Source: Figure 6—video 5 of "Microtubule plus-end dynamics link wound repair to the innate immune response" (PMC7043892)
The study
The authors use a 405 nm laser to make small wounds in the epidermis of living young adult C. elegans, film the cytoskeleton, membranes and vesicles, and test how wound repair and the innate immune response relate. The main epidermis, hyp7, is one large multinucleate cell under the cuticle.

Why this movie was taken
It is part of the description of vesicle markers in the epidermis. The strain is frSi13, a single-copy insertion of dpy-7p::GFP::RAB-11, otherwise with no treatment mentioned; GFP (shown in grey) marks RAB-11, used here as a marker of recycling endosomes. The caption mentions no wound and no wound site is marked; a separate movie shows this strain wounded. Worms were immobilised with 0.01% levamisole. Single panel, probably spinning disk microscopy. The printed clock is min:s and runs from 00:00 to 01:59; about 240 distinct frames would mean roughly 0.5 s each, but the interval is not stated for this file. No scale bar is visible.

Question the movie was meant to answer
How is RAB-11 distributed in the adult epidermis, and what, if anything, does it do over time?

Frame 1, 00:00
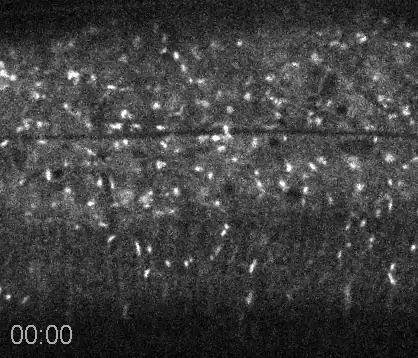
The main epidermis, hyp7, is a single multinucleate cell spread beneath the cuticle, which it secretes at its apical surface. Over the body-wall muscles it thins to a sheet, while laterally it is thicker and holds more cytoplasm. It keeps its membranes supplied by endocytosis and recycling. In other cells, the small GTPase RAB-11 in its GTP-bound form sits on recycling endosomes and helps return cargo to the plasma membrane, with motors and the cytoskeleton carrying these carriers; GDP-bound RAB-11 can be held in the cytosol. With no wound reported, the movie asks where this pool resides and how mobile it is at rest.

At the start, RAB-11 is scattered through the cell as many discrete puncta and small clusters over a weaker haze, probably cytosolic protein plus out-of-focus vesicles. The thicker, probably lateral, cytoplasm is rich in compartments, whereas the flank beyond it has fewer, many elongated across the body axis, perhaps along circumferential tracks over muscle. Small unlabelled pockets may be other organelles. A thin RAB-11-poor line running lengthwise could be the seam, where the dpy-7 promoter is thought to be inactive, or a cuticle ridge. RAB-11 shows no single focus of recruitment; one frame cannot show motion.

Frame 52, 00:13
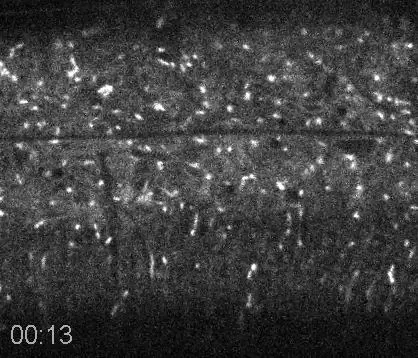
Within 13 s, hyp7 has rearranged much of its RAB-11 pool while keeping the overall distribution, as expected of ongoing recycling traffic at rest. The RAB-11-poor lengthwise line and several unlabelled pockets stay put as compartments change position between them, so the endosomes are moving within the cell rather than being carried by body movement.

The clearest movements are outward runs. One elongated carrier leaves the border of the lateral cytoplasm at about 3 s and crosses most of the imaged flank by 10 s, passing a neighbour that stays still until about 8 s; a second makes a similar run from 5 to 11 s. Such straight, sustained circumferential runs fit motors on aligned tracks, probably microtubules.

Mobility is uneven. A pair of compartments farther along the flank and a hazy lateral cluster persist, perhaps tethered or serving as sorting sites, and a larger RAB-11 cluster that appears in the lateral cytoplasm by about 4 s remains. Laterally, crowded streaks come and go in mixed directions, and fusion, exocytosis or passage out of focus could each explain a disappearance.

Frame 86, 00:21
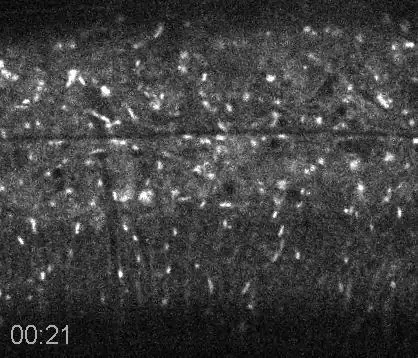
Hyp7 keeps its recycling system in steady turnover: RAB-11 carriers move around longer-lived compartments that are themselves being remodelled. The hazy lateral cluster stays in place as short streaks appear beside it and vanish, and by 20 to 21 s it and its immediate neighbour hold brighter, more compact RAB-11. Local arrival of carriers could explain this, as could RAB-11 recruitment from the cytosol or membrane moving into focus. The larger lateral cluster instead becomes lobed, then branched at about 17 s, and is smaller by 21 s, consistent with tubules or vesicles leaving it, though no fission is resolved.

Track orientation still varies by region: streaks beside the RAB-11-poor line lie mostly lengthwise, those over the flank circumferentially. The flank carries traffic both ways at once. From about 16 to 21 s one compartment creeps toward the lateral cytoplasm, while a carrier on a neighbouring path moves outward past it, accelerating after 19 s. The flank pair I called persistent has now changed shape and position, so stable tethering looks less likely. RAB-11 still gathers at no single site across the cell.

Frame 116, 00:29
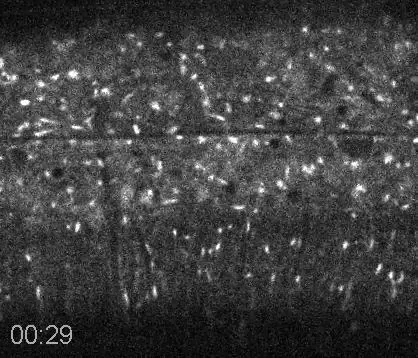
Hyp7 sends some RAB-11 compartments outward along the flank while others stay anchored, so its traffic is directional locally but not convergent. Between about 25 and 29 s, two neighbouring flank compartments appear to move away from the lateral cytoplasm in parallel, next to thin RAB-11-poor circumferential lines. A third creeps the same way more slowly, and one elongated compartment barely moves. With the earlier inward creep, this suggests two-way transport, probably by motors on microtubules.

In the lateral cytoplasm, the brightening of the hazy cluster and its neighbour has faded back to haze by 24 s, so it was a fluctuation rather than sustained accumulation. Streaks beside the neighbour at 25 to 26 s could be carriers leaving or merely passing. A branched RAB-11 compartment becomes compact and then persists. Near the lengthwise line, a long curved RAB-11 structure at 27 s, gone by 29 s, supports transient tubules. A row of puncta elsewhere may be a beaded tubule or vesicles sharing a track.

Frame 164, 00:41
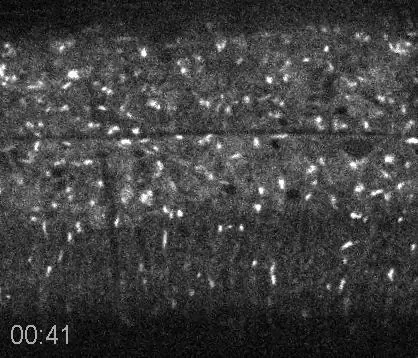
Hyp7 keeps its RAB-11 traffic in turnover, with carriers crossing the flank in both directions around a few compartments that hold their places. In the lateral cytoplasm, the compact neighbour of the hazy cluster brightens from about 33 s and peaks near 38 s. At 37 s a chain of RAB-11 puncta or a beaded tubule reaches from it toward the lengthwise line, and by 39 s the chain has broken up. An elongated body then leaves the neighbour's edge and moves out over the border from about 38 to 41 s, which fits a sorting compartment releasing a carrier, though chance proximity is possible.

On the flank, one carrier runs inward to the border between 33 and 37 s. Behind it, an elongated structure comes in from the outer flank, meets another compartment at 37 to 38 s, becomes compact, and by 41 s is dividing into two bodies. This is consistent with fusion and fission, or with two carriers meeting. Two compartments at the border also come together by 40 s. One flank compartment stays nearly fixed for all 12 s, so some flank endosomes are probably tethered after all. RAB-11 shows no cell-wide redistribution.

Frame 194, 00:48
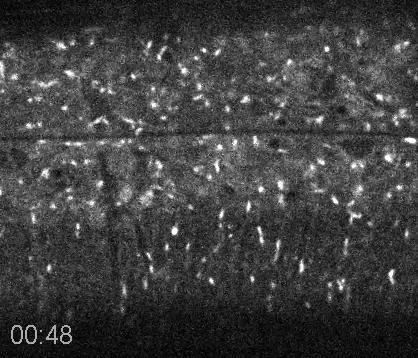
Hyp7 now shows RAB-11 carriers starting runs in opposite directions on nearby flank paths. Of the two bodies parting on the flank at 41 s, the inner one travels steadily inward and reaches the lateral cytoplasm by 46 s, the clearest complete inward run so far. The compartment assembled at the border does the reverse: it holds still until about 45 s, then moves outward along the flank, stretched along its path. Both fit motors on circumferential tracks, probably microtubules, with the second released from a tether or newly engaged by motors. A third carrier moves slowly inward from the outer flank from about 44 s.

Nearby, a compartment at the same border keeps its place from about 44 s. An elongated RAB-11 carrier adjoins it at 46 to 47 s, and by 48 s only one bright, compact body remains. Fusion or a tubule retracting would fit, though overlap followed by departure is possible.

Beside the RAB-11-poor line, a bright elongated compartment gives way to a lengthwise row by 46 to 48 s, perhaps by spreading or dividing along longitudinal tracks. The hazy cluster persists, and RAB-11 still converges nowhere.

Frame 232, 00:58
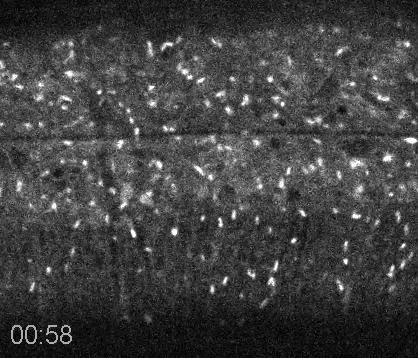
Hyp7 continues its two-way traffic, and a new fixed compartment appears on the flank. The carrier that set off from the border creeps outward while tilting and meets a second outward-moving streak in a V by 54 s. The second streak is stretched at that moment; by 54 to 55 s its inner end is a separate body that then stays put, while its outer end and the first carrier lie together as one compact body. This fits a tubule dividing, one half anchoring and the other fusing, although close contact without fusion is possible, and two bodies lie at the outer site by 58 s. Close by, a carrier moving in from the outer flank becomes two bodies at 50 to 51 s, and both move inward, one after the other.

At the border, a bright compartment holds its place for the whole interval. Small RAB-11 puncta approach it from the lateral cytoplasm at 50 to 51 s, and by 53 s it stands alone and compact, perhaps after delivery.

The hazy cluster persists, whereas the lengthwise row beside the RAB-11-poor line has mostly dispersed.

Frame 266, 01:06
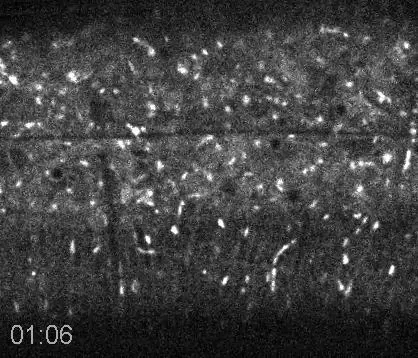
Hyp7 now loads RAB-11 at a few lateral sites for several seconds while tubules form and break nearby. Across the RAB-11-poor line, one compact compartment is approached by a row of puncta from about 57 s to 1:00 and by a streak at 1:02 to 1:04; its signal rises about 2.5-fold by 1:06 as it becomes branched, consistent with repeated delivery, though carriers may only be clustering. Beside the hazy cluster, a thin thread spanning the border at 59 s shortens, and a bright compact body sits there from 1:01 to 1:03. It stretches by 1:04, long curved threads lie around the cluster, and these have largely broken up by 1:05. This fits a tubule retracting and re-extending, although aligned carriers could look similar.

On the flank, the compartment that settled there at about 54 s elongates outward at 1:04, and by 1:06 a long curved thread runs from it to where two separate bodies lay, perhaps through tubule extension or linking. The bright border compartment and a neighbour stay nearly fixed throughout, which strengthens the case for tethering. RAB-11 still shows no cell-wide convergence.

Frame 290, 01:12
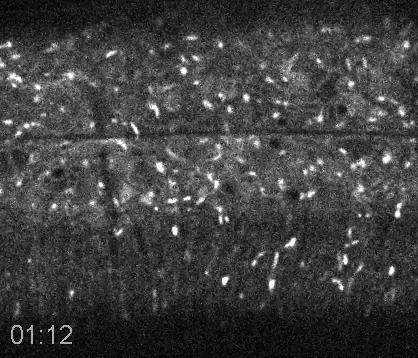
Hyp7 is breaking up the long flank tubule and delivering a carrier to an anchored compartment. The curved RAB-11 thread seen at 1:06 thins by 1:09, leaving the fixed inner compartment and a separate outer body; the outer body stretches again at 1:10 before compacting with a thin tail. Tubule fission under motor pull would fit, though adjoining carriers could have separated instead.

Farther along, a carrier moves steadily outward from the border from about 1:06 and reaches a stationary flank compartment at 1:11. By 1:12 one body remains there, about a quarter brighter than the resident was before. This is good evidence for docking and probably fusion.

At the border with the lateral cytoplasm, a compact body stays fixed for all 6 s. An elongated carrier meets it at 1:07, then lies apart on its lateral side by 1:08, which fits transient docking. Its neighbour becomes one of a close pair at 1:12, when a second body arrives from the lateral cytoplasm.

The branched cluster beside the RAB-11-poor line overlaps it until about 1:10 and has lost about half its signal by 1:12, resolving into streaks on either side. RAB-11 still gathers nowhere cell-wide.

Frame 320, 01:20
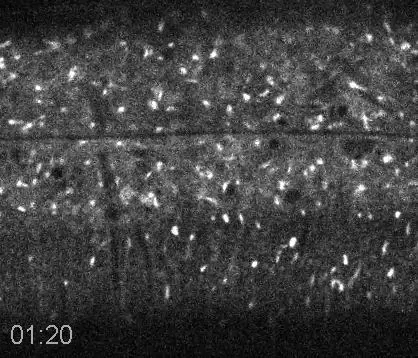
Hyp7 now appears to release what it has just taken in. The flank compartment that received a carrier holds its place until about 1:16, then stretches inward and divides at 1:16 to 1:17. The larger part moves back toward the lateral cytoplasm, close to the path of the arriving carrier, until it drops from view by about 1:19. The smaller part stays at the original site with about a third of the earlier signal. Arrival, a pause of some 5 s and departure fit fusion followed by fission at a sorting endosome, or a carrier docking and then leaving without fusing.

Nearby, the compartment anchored since about 54 s becomes compact and does not move, while the long carrier beside it stretches outward at 1:13 to 1:15 and a small body lies farther out by 1:16 to 1:17.

At the lateral border, branched, mostly lengthwise RAB-11 structures at 1:15 reach a body on the flank side by 1:16 and separate from it by 1:17, perhaps transient tubules. Beside the RAB-11-poor line, an elongated compartment shrinks in place and is gone by 1:20, through membrane loss, RAB-11 release or focal drift. The hazy cluster persists, and RAB-11 still converges nowhere.

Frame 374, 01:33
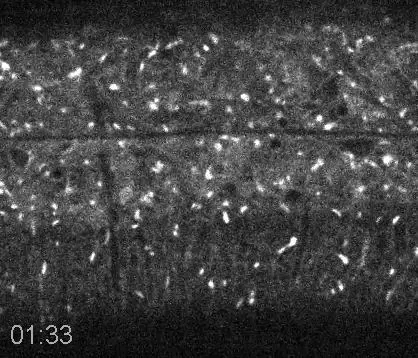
Hyp7 keeps a subset of its recycling compartments anchored while traffic around them turns over, and several flank compartments hold position for all 13 s. Carriers repeatedly use one oblique path past the brightest of these. A carrier farther out moves inward and joins it by 1:22 to 1:23; another comes from the lateral cytoplasm, passes it at about 1:26 and continues outward. A short extension on the compartment then sheds a bead outward at 1:28 to 1:30. The compartment is compact until the outer body returns inward and contacts it at about 1:33. A RAB-11 tail here can therefore be an arriving carrier, although a tubule drawn out and retracted could look similar.

At the lateral border, another fixed compartment adjoins a bent, elongated RAB-11 structure at 1:24 and is more compact again by 1:29, so anchored endosomes are probably repeated contact or sorting sites.

Beside the RAB-11-poor line, curved and circumferential tubule-like structures at 1:29 shorten by 1:31 and give way to a short lengthwise row by 1:33, through retraction, fission or replacement. The hazy cluster's neighbour brightens at 1:29 and fades again. RAB-11 shows no lasting cell-wide recruitment.

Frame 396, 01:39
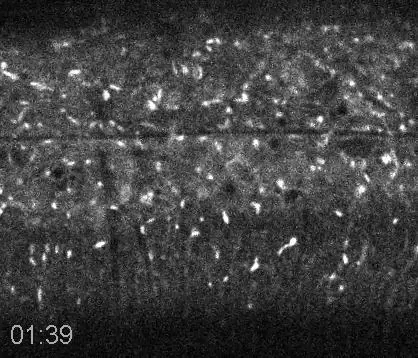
Hyp7 keeps sending carriers past its anchored flank compartment along the same path. The outer body that touched the compartment at about 1:33 separates again after 1:34. From 1:35 a new carrier approaches from the lateral cytoplasm, overlaps a short tail of the compartment at 1:37 and lies just beyond it half a second later. By 1:38 to 1:39 a thin RAB-11 thread links the two. The long extension at 1:39 therefore includes a carrier seen to arrive, so contact along a shared track explains it better than a tubule grown from the compartment alone; a short tubule reaching toward the carrier remains possible.

Across the RAB-11-poor line, a compact compartment sprouts an extension at 1:35, stretches at 1:36, and is two bodies from 1:37 onward, good evidence for fission. Nearby, puncta and streaks form a lengthwise chain at 1:38 that has separated by 1:39, consistent with a beaded tubule or shared track.

Elsewhere on the flank, an elongated carrier comes inward by 1:37, reaching a settled body, and short RAB-11 streaks lie side by side at 1:39, as parallel circumferential tracks would arrange them. The hazy cluster persists, without cell-wide convergence.

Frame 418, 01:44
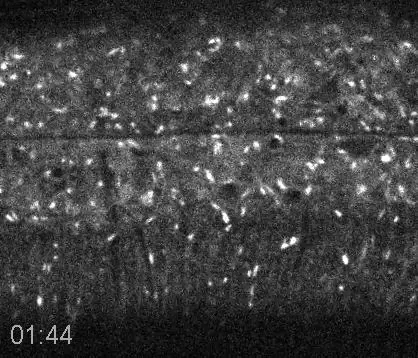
Hyp7 is dividing tubules within a second or so while its anchored compartments keep making and losing contacts. Across the RAB-11-poor line, a compartment sends a bent RAB-11 thread toward the line at 1:40; before 1:41 the thread has become a lengthwise streak and a separate curved piece, which then compacts. Rapid tubule fission fits best.

On the flank, the extension of the bright anchored compartment is drawn in to a short stub by 1:41, lengthens again by about 1:43, and by 1:44 two bodies lie side by side. The carrier that arrived may have fused and be pinching off again, or may have stayed a docked neighbour throughout. At the lateral border, another fixed compartment has puncta on both its inner and outer sides at 1:42, is joined into a curved chain at 1:43, and has partly separated again by 1:44, consistent with transient docking or tubule formation.

One carrier curves along an unlabelled pocket at 1:42, supporting tracks that bend around organelles. The hazy cluster persists, and RAB-11 still converges nowhere.

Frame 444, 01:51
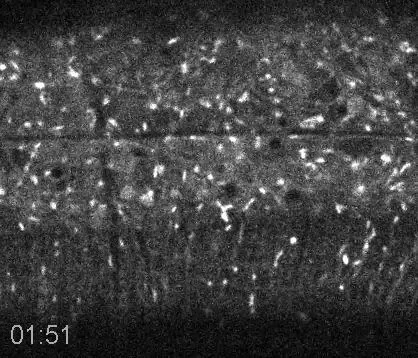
Hyp7 now separates a carrier from its anchored flank endosome and sends another past it without stopping. The companion of the bright flank compartment parts by 1:46 and moves outward along the oblique path, reaching a pause point by about 1:49. A second carrier comes from the lateral cytoplasm, passes close beside the compartment at 1:48 to 1:49, and nears the first by 1:51. The compartment is left compact and about a quarter dimmer than when last compact, consistent with membrane leaving, though focus could contribute. Passing contacts are thus real here, and not every apparent contact is delivery.

At the lateral border, the other fixed compartment has lost its inner chain by 1:45. A thin RAB-11 carrier then moves outward past an unlabelled pocket, curves around its edge and abuts the compartment at 1:47 to 1:48. By 1:50 a long lengthwise thread crosses the compartment's inner end, and at 1:51 a forked body remains with a separate streak nearby. Docking, tubule extension and fission would fit, although contact without fusion remains possible.

Beside another fixed flank body, RAB-11 puncta form a curved chain, probably carriers sharing a track. RAB-11 still converges nowhere cell-wide.

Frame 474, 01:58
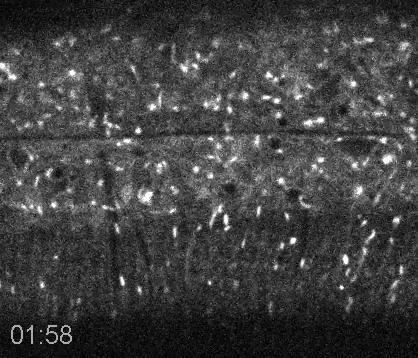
Hyp7 ends much as it began, with RAB-11 carriers alternating between runs and pauses around longer-lived compartments. Beside the thin RAB-11-poor circumferential line on the flank, one carrier appears to move outward between 1:51 and 1:53, stays nearly fixed until about 1:57, then shifts slightly back inward. That fits motor transport interrupted by tethering or opposing motors.

At the lateral border, the forked body stays put until a RAB-11 chain reaches it from the lateral cytoplasm at 1:57. By 1:58 two separate elongated bodies lie there, consistent with another round of docking or tubule formation and fission. Beside the RAB-11-poor line, lengthwise streaks give way at 1:54 to a bent one; by 1:56 RAB-11 runs along the line and then turns circumferentially away from it, as if longitudinal and circumferential tracks meet there. The hazy cluster's neighbour brightens again near 1:54, as before.

Over two minutes, RAB-11 remains distributed and dynamic, with local exchange but no cell-wide recruitment, a useful resting baseline for the wounded animals.

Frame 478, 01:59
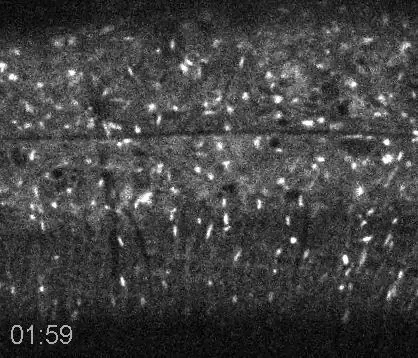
Hyp7 is still dividing and dispatching RAB-11 carriers in the last second, with traffic running both ways. At the lateral border, next to a fixed compartment, an elongated carrier comes apart. Its inner body shifts toward the lateral cytoplasm while its outer streak moves out along the flank, consistent with opposing motors stretching and cutting a tubule, although two touching carriers could also part this way. Two other flank carriers move outward as a third creeps inward, and a long RAB-11 thread farther along breaks into separate bodies.

The hazy cluster's bright neighbour changes from compact to elongated and extends a tail toward the flank, so its fluctuations probably include tubule formation as well as brightness changes. Close by, a lengthwise chain at the border gives way to a short circumferential one, perhaps by switching tracks. RAB-11 remains distributed, with no cell-wide recruitment.

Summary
Hyp7, the syncytial epidermis that secretes the cuticle, keeps a dispersed pool of RAB-11 recycling endosomes in which mobile carriers circulate among longer-lived compartments. At 0:00 RAB-11 marks many puncta over a hazy background, densest in the probably lateral cytoplasm and sparser on the flank. Within 13 s many carriers have changed position, while unlabelled pockets and several endosomes, including the hazy cluster and its neighbour, stay put to 1:59. Flank carriers are mostly elongated circumferentially. They run both ways, but sustained outward runs outnumber inward ones about three to one; single carriers cross most of the flank in 7 s outward (0:03 to 0:10), and another reaches the lateral cytoplasm from mid-flank in 5 s (0:41 to 0:46). This fits motors on aligned tracks, probably microtubules. Fixed compartments receive and lose RAB-11: one on the flank gains a carrier at 1:11 to 1:12 and splits at 1:16 to 1:17. Lateral sites load and disperse within seconds (0:58 to 1:12). The overall distribution scarcely changes by 1:59, so this looks like steady-state recycling.

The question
The movie answers the question clearly for distribution and partly for behaviour. RAB-11 occupies scattered puncta, clusters and short tubule-like structures throughout the imaged epidermis, denser in the lateral cytoplasm and circumferentially elongated on the flank (0:00, 0:41, 1:59). Over time carriers run, pause, stretch and divide around persistent compartments, without lasting recruitment to any site. Fusion, fission and exocytosis are not proven, because carriers are crowded and leave focus. One marker in one plane of one animal cannot show cargo, tracks or motors, nor confirm that every punctum is a recycling endosome. The separate wounded movie of this strain shows dense RAB-11 near the wound by 12:30, so two resting minutes contrast with it but do not match its timescale.

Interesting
1. Some RAB-11 compartments stay fixed for the whole movie, and carriers meet others. The best case is a flank compartment that becomes about a quarter brighter on a carrier's arrival (1:12) and keeps about a third of its signal after a larger part leaves inward (1:17). They could be tethered sorting stations. I am confident of persistence, but only moderately of exchange. Two-colour imaging with a labelled recycling cargo, plus photobleaching of single compartments, would test this.

2. Carrier orientation differs by region: strongly circumferential on the flank, often lengthwise beside the RAB-11-poor line, and mixed elsewhere. In larvae, hyp7 microtubules form circumferential bundles over muscle and a meshwork laterally [PMC7755398], which would match. The outward bias could reflect track polarity, or inward carriers passing out of focus. Co-imaging tubulin and EBP-2, then acutely depleting kinesin or dynein, would test this.

3. Carriers from the lateral cytoplasm pass one anchored flank endosome along the same oblique path three times (1:25 to 1:28, 1:35 to 1:38, 1:46 to 1:51). On some occasions RAB-11 threads link the two, and once the carrier passes without stopping. A shared track beside a tethered endosome explains this better than a tubule repeatedly regrown from it. I am fairly confident of the passes, less so of fusion. Faster volumetric imaging, with RME-1 or dynein disrupted, would separate docking from fusion.

